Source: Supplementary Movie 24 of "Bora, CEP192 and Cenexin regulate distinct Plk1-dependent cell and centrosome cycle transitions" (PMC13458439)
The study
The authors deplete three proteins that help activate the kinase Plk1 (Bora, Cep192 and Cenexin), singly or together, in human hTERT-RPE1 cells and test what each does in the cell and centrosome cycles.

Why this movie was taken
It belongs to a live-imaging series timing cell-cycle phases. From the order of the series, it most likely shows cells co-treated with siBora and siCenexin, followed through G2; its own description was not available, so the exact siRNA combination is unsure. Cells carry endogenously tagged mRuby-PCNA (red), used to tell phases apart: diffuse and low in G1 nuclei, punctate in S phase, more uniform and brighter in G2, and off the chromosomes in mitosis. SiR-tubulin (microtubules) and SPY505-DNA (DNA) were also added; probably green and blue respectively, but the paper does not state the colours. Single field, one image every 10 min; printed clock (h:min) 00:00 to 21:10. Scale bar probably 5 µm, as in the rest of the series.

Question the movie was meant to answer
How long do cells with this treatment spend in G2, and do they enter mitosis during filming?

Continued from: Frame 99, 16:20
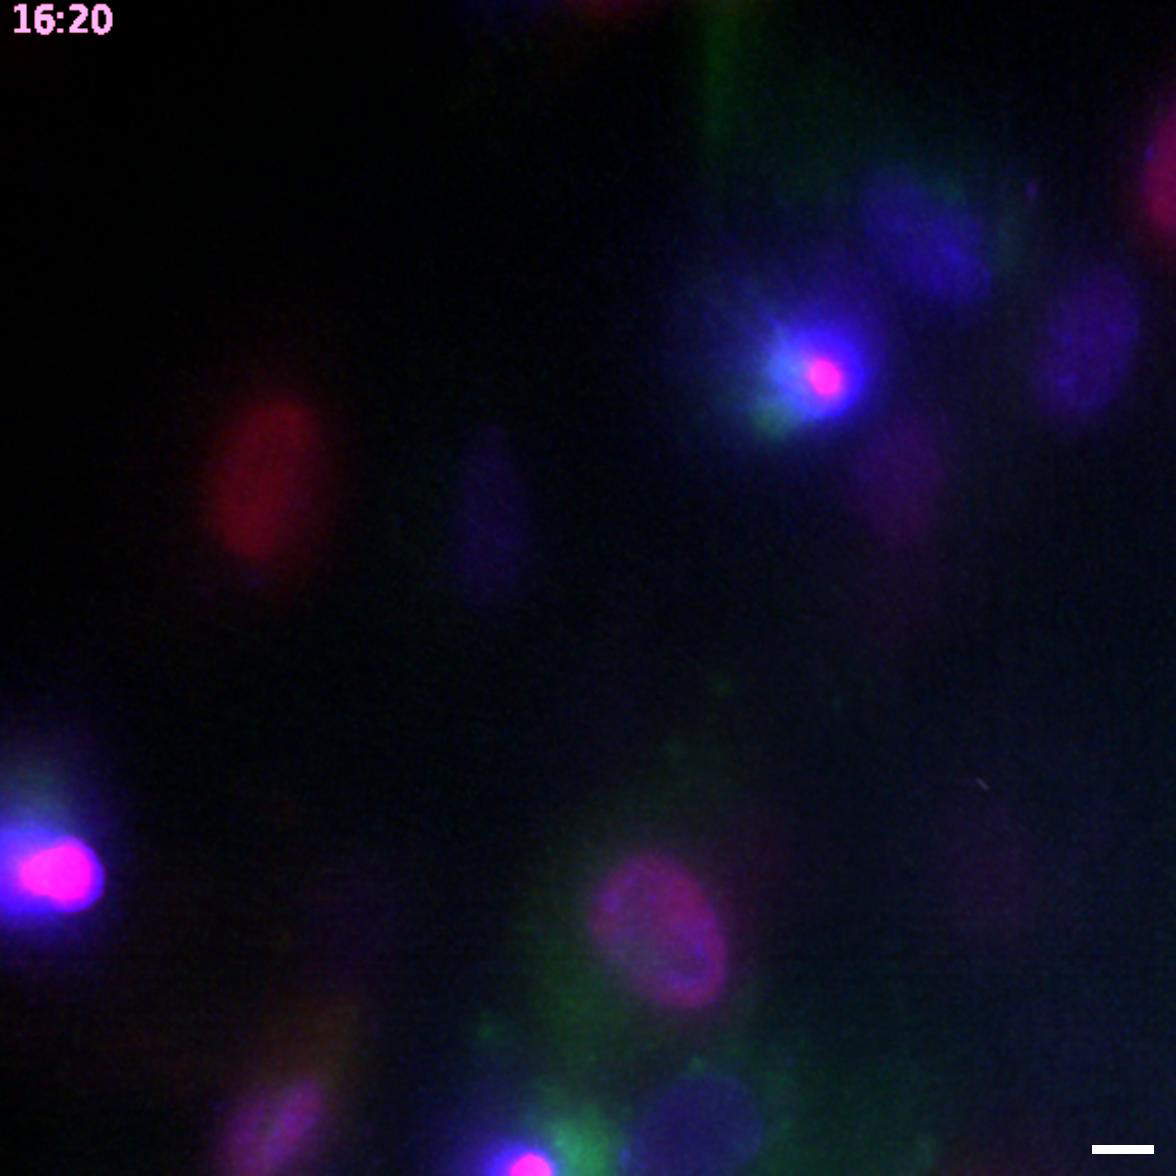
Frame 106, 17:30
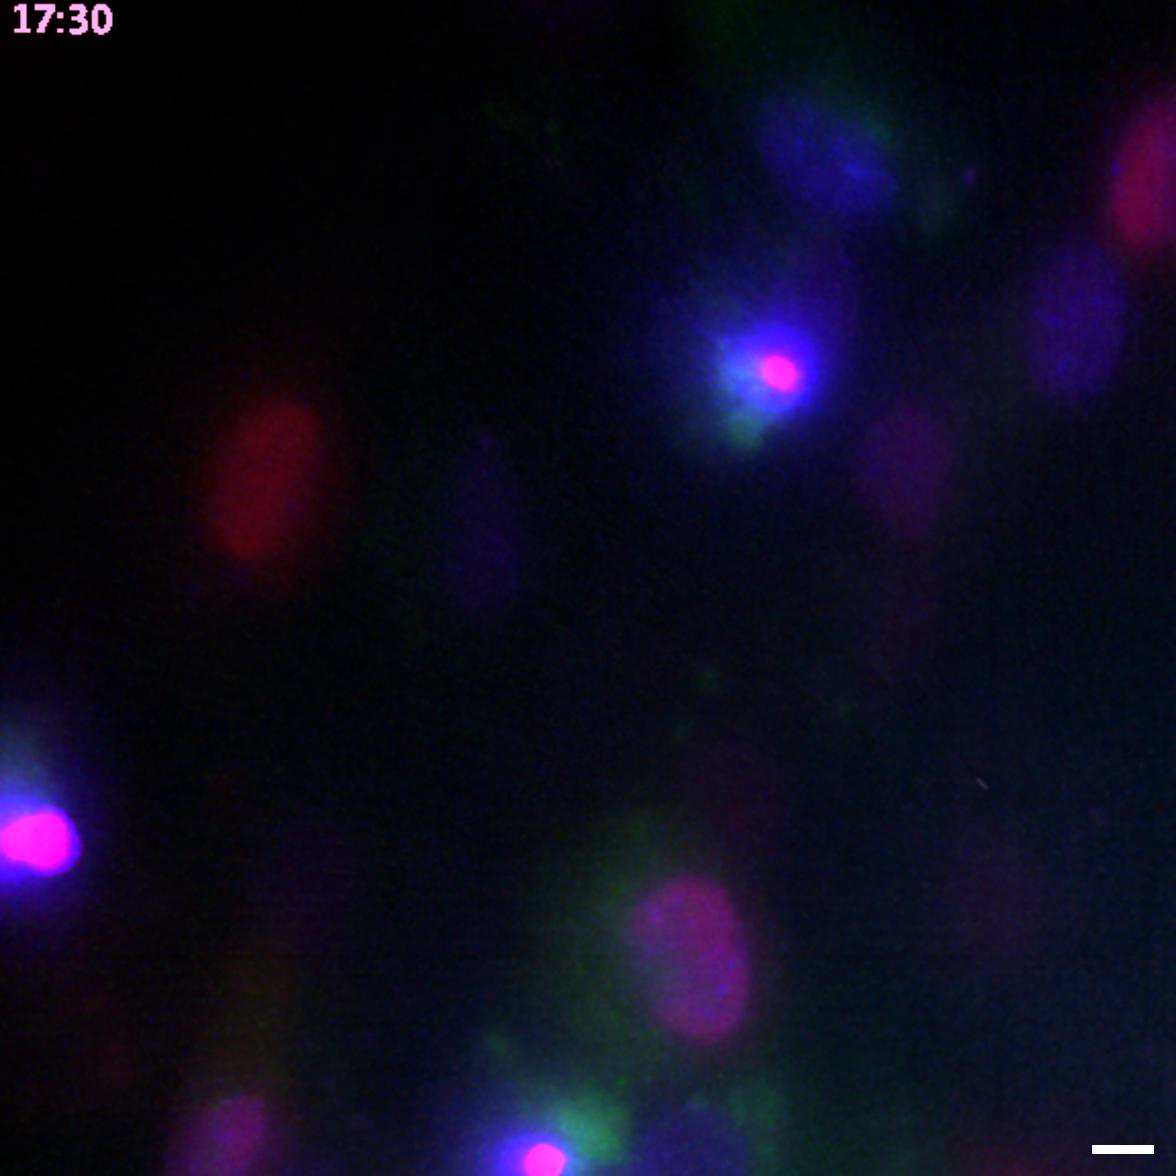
The first G2 cell still does not enter mitosis, about 17 h 10 min after its PCNA foci disappeared. Its nucleus moves a further few micrometres and turns slightly, but keeps PCNA inside a smooth outline. The brighter rim seen at 16:20 evens out instead of developing into condensed chromosomes, which weakens any reading of it as early prophase. Microtubules form a diffuse, lopsided array beside the nucleus, with no paired poles. Delay or arrest remains the best reading; weak Plk1 activation or a DNA-damage checkpoint could hold it there.

The upper-right low-PCNA cell is the most mobile: its nucleus travels steadily about 10 µm, and a tubulin patch and a tiny DNA-positive speck behind it follow. They probably belong to this cell, the speck perhaps being a micronucleus or adhering debris. This is sustained interphase migration.

At the right edge, a nucleus with bright, fairly even PCNA comes further into view, possibly in G2 but with no visible S-phase exit to time. The lower-left nucleus, probably the third G2 cell, withdraws toward the field edge, still uncondensed.

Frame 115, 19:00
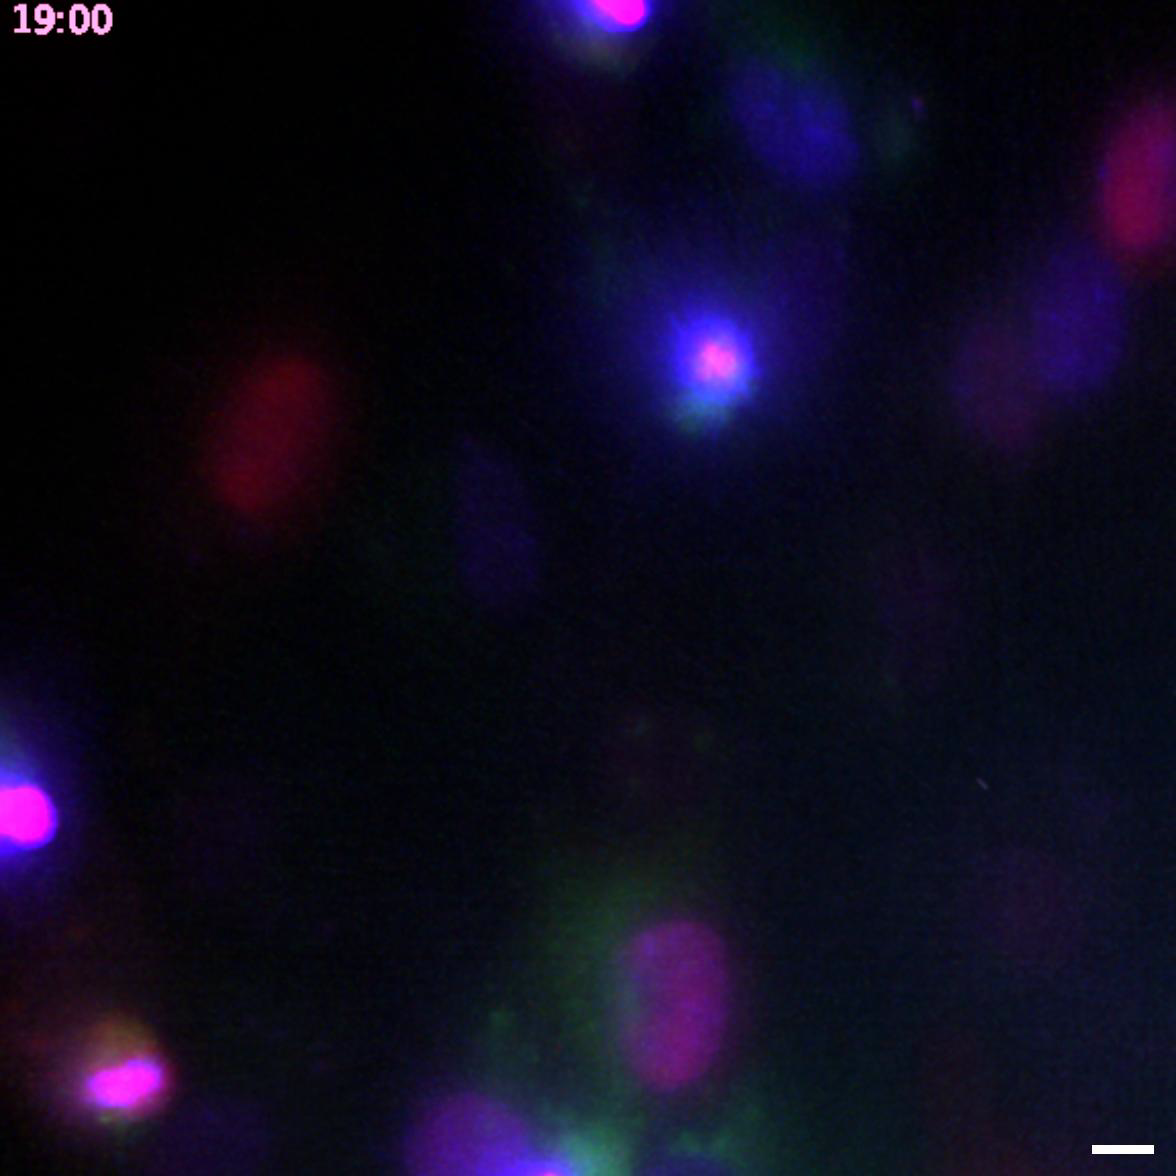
The lower-left cell, probably the third G2 cell about 15 h past its loss of PCNA foci, undergoes an abrupt change and is probably dying. Its elongated nucleus is still fairly even at 18:00 and narrows from 18:10 beside a single bright tubulin spot. At 18:30–18:40 the chromatin contracts into several dense clumps while PCNA spills into a rounded cell body. By 18:50–19:00 the clumps have merged into a smooth, intensely DNA-bright bar about 6 µm long. The single tubulin spot, set on a thin trailing process, and the lack of two poles match the earlier apoptotic cells better than the dividing cell at 06:00. Clumped chromatin and released PCNA would also occur in mitosis, so that stays open until chromosomes separate or the body shrinks further.

The first G2 cell, now about 18 h 40 min past its loss of foci, still keeps PCNA in a smooth nucleus with no spindle. The nucleus shifts a few micrometres, so arrest or long delay still fits best. The right-edge nucleus also keeps even PCNA.

The dim-PCNA daughter nucleus beside the upper-right corpse migrates about 10 µm toward its neighbour, still without foci. The corpse turns, and its core becomes mottled after 18:40, either breaking up or changing orientation.

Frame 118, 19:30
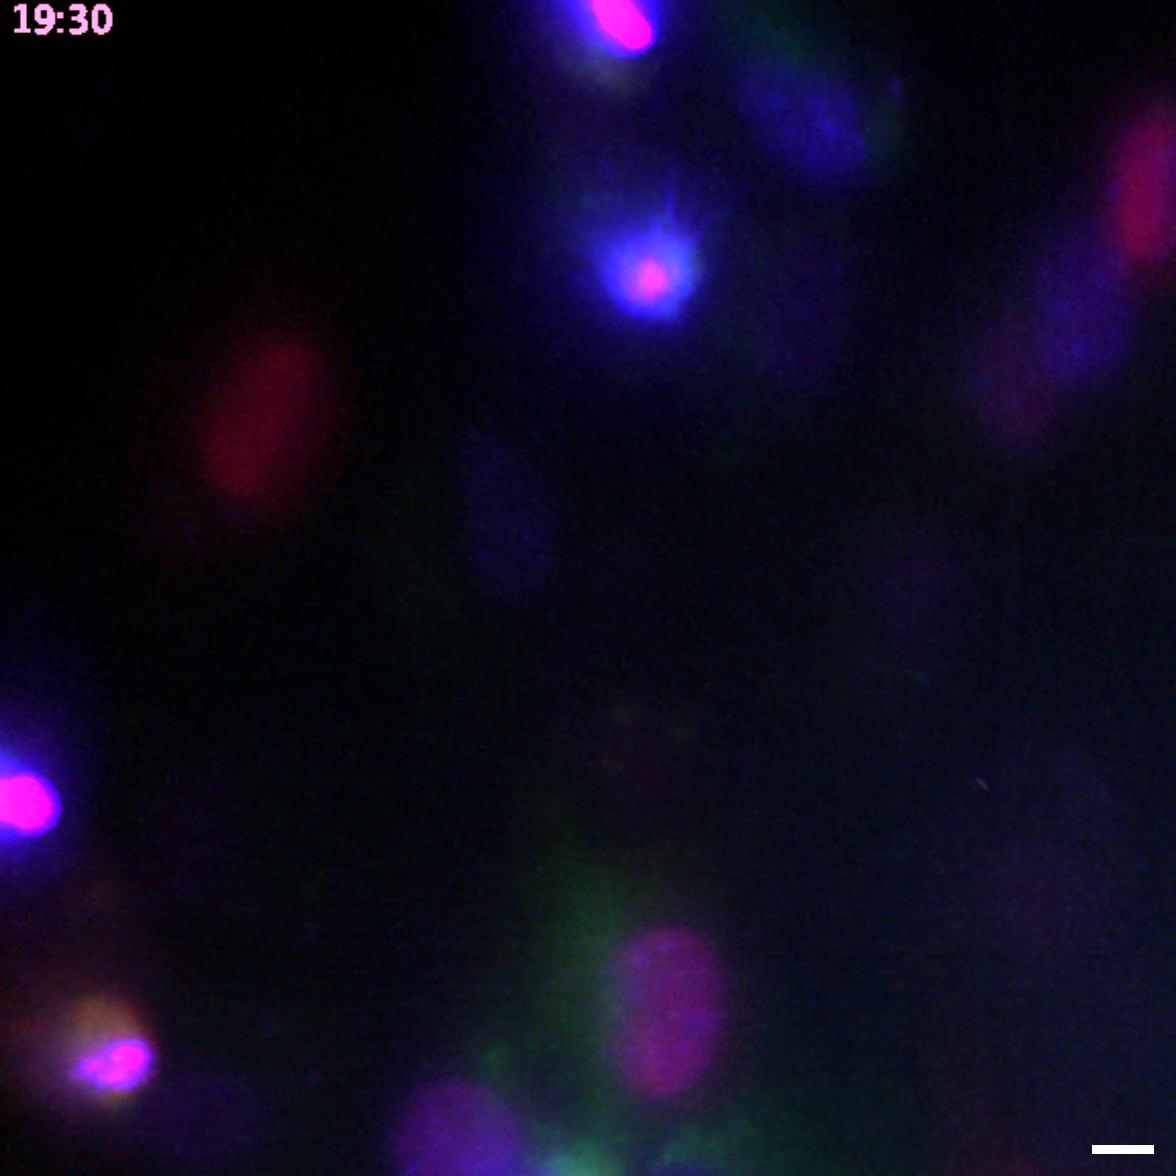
The lower-left cell, probably the third G2 cell, keeps its chromatin tightly compacted and does not divide. Its smooth DNA-bright bar tilts and becomes uneven by 19:30, with a rounder, brighter lobe and a fainter one, while tubulin fills the rounded body without forming two poles. Early collapse of apoptotic chromatin would explain this. A tilting metaphase plate in an off-axis spindle remains possible: the body has not clearly shrunk, PCNA haze still surrounds it, and 30 min without anaphase is not decisive.

The upper-right corpse drifts about 9 µm, mostly after 19:10. Its tubulin patch swings round and merges with the body, while fine DNA-dye-positive spikes appear on its leading side by 19:20, perhaps membrane tethers. Its core stays single and compact, so the earlier mottling probably reflected orientation rather than breakup. Neighbouring cells may be dragging it. Another dense, DNA-bright body moves in at the top of the field. Its core is larger than that of the corpse that left there earlier, so it is probably a different dead cell, of unknown origin.

The first G2 cell, now about 19 h 10 min past its loss of foci, keeps nuclear PCNA without condensation or a spindle, extending the apparent arrest.

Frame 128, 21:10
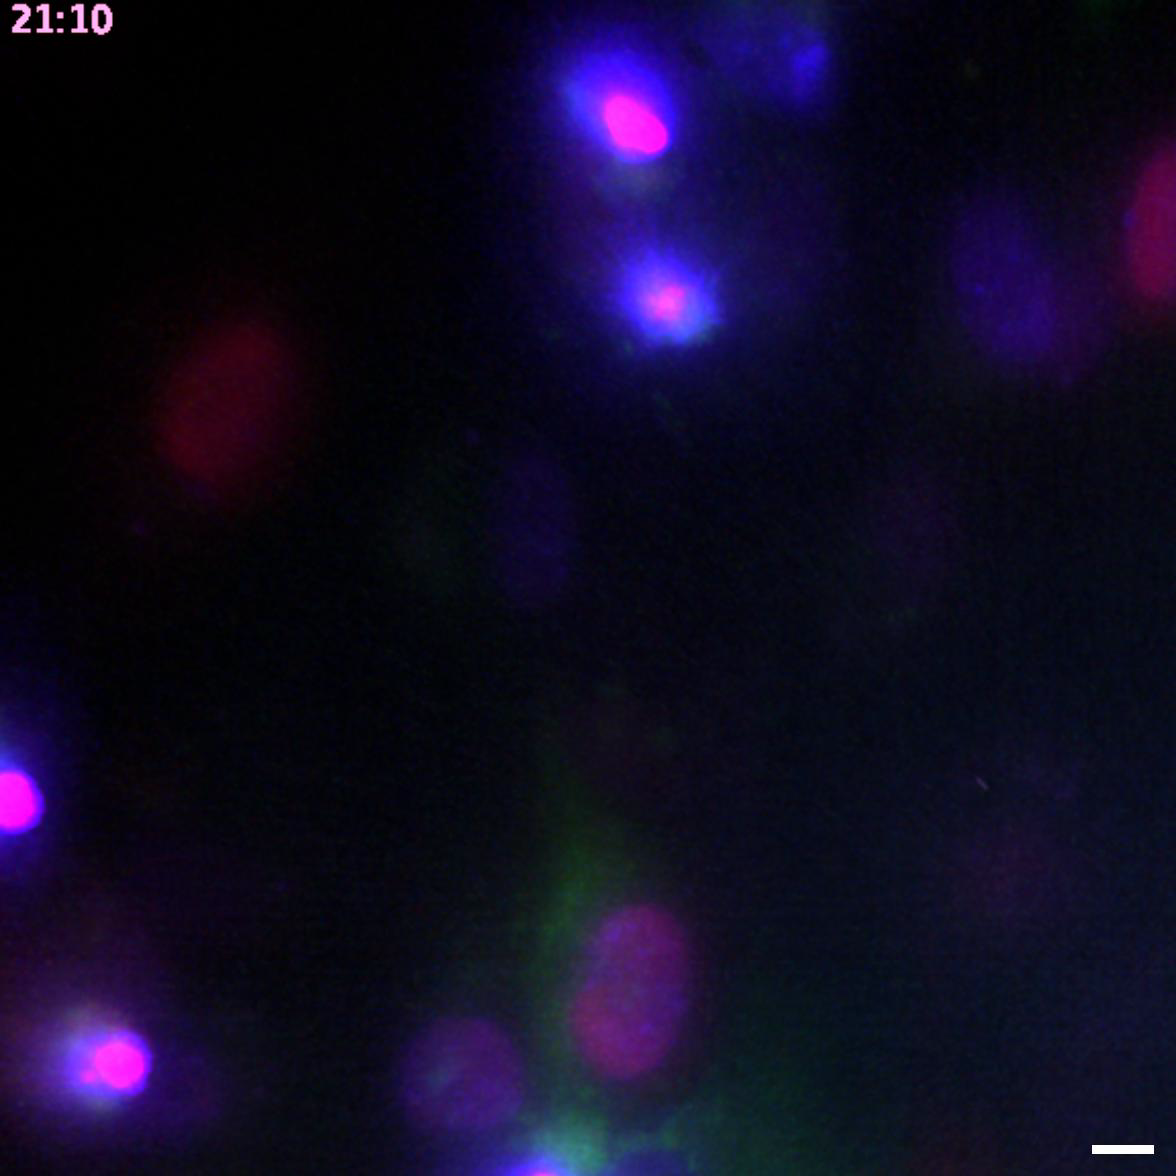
The lower-left cell is now best read as apoptotic, so the open possibility of mitosis is largely settled. Its two chromatin lobes draw together after 20:00 into one smooth, DNA-bright ball with a small side fragment by 20:40, while the PCNA haze around it fades and its DNA signal keeps rising, probably through extra dye entry. More than two hours after compaction it has neither built a bipolar spindle nor separated its chromosomes; chromatin collapse in a dying cell explains this better than a tilted metaphase. If it is the third G2 cell, it died after about 15 h in G2.

The first G2 cell ends filming undivided, about 20 h 50 min after losing its foci, with PCNA still in a smooth nucleus. That is only a minimum G2 length, yet about five times the roughly 4 h of one siControl cell in this study, strongly suggesting delay or arrest. Weak Plk1 activation is plausible, but DNA damage or imaging stress could contribute.

The field's only clear mitosis remains the early one, so any block is incomplete. Its remaining daughter, one of two low-PCNA nuclei sliding past each other on the right, shows no replication foci nearly 15 h after anaphase, and its PCNA has dimmed to about half. In other work loss of mRuby-PCNA marks cell-cycle exit [PMC5464964], so it may be becoming quiescent.

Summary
PCNA loads at active replication forks and leaves when they terminate. Cdk1, helped by Plk1 and its co-activators, then triggers mitotic entry. Three cells finished S phase early: the upper-right at about 00:20, the central at 01:40 and the lower-left (third) at 03:00. A fourth, at upper left, showed fine foci from about 03:00, entered G2 at about 11:20 after at least 8 h of replication, and left view near 16:00 undivided. One cell divided: it condensed its chromosomes by 05:40, aligned them on a bipolar spindle by 06:10 and separated them by 06:20. Its remaining daughter still showed no replication foci at 21:10, and its PCNA had dimmed.

The upper-right cell migrated through the field centre and ended filming in G2. The central cell moved up beside the fourth and left at about 15:10, undivided. The third probably died in G2 at 18:10–20:40. Two low-PCNA cells also died in view (07:00–07:20 and 10:00–10:50), and three more dense bodies drifted in already condensed.

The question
Partly answered. Entry is clear: one cell enters mitosis (05:40–06:20) and exits normally. The visible part of its nucleus was free of foci from 00:00, so its G2 probably lasted at least 5 h 40 min.

No cell gives a complete G2, from loss of foci to mitosis. Minimum lengths are 20 h 50 min for the upper-right cell (00:20–21:10), 13 h 30 min for the central one (01:40–15:10), about 15 h for the third if it is the cell that left and returned at lower left (03:00–18:10), and 4 h 20 min for the fourth (11:20–15:40). In the study's siControl G2 movie one cell takes about 4 h (00:20–04:30), while in the siBora G2 movie one cell stays undivided for about 15 h (00:40–15:40). Three cells here therefore show a long delay or arrest that fits weak Plk1 activation. With one control cell, an uncertain siRNA identity and no reporter of Plk1, Cdk1 or DNA damage, the cause is not shown.

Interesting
1. Two cells ended S phase with one large PCNA domain (01:40–02:50 and 09:50–11:10), and a siControl cell shows the same, so it is probably a normal late-replicating block and not a depletion effect. The inactive X, which replicates in late S phase [PMC10442229], is a candidate. I am fairly sure of the pattern, but not of its identity. XIST RNA FISH or macroH2A labelling with PCNA would test it.

2. The longest-waiting cell kept migrating, with a single tubulin spot about 15 µm ahead of its nuclear centre (10:20–14:30). The spot could be an unseparated centrosome pair, a cilium or a microtubule aggregate, and the cell may have left the cycle. Confidence is low. Centrin, γ-tubulin and ARL13B would identify the spot; cyclin B1 and p21 reporters would show whether G2 was abandoned.

3. The third cell probably collapsed after about 15 h in G2, so long arrest may end in death. In the next movie of the series a cell also collapses near 21:00 after a similarly long wait. Dye could contribute: nuclei differ greatly in DNA-dye signal, and another live DNA stain, SiR-Hoechst, causes DNA-damage responses and G2 arrest in RPE1 cells [PMC5962532]. This is speculative; caspase and 53BP1 reporters, dye-free imaging and control siRNA would test it.

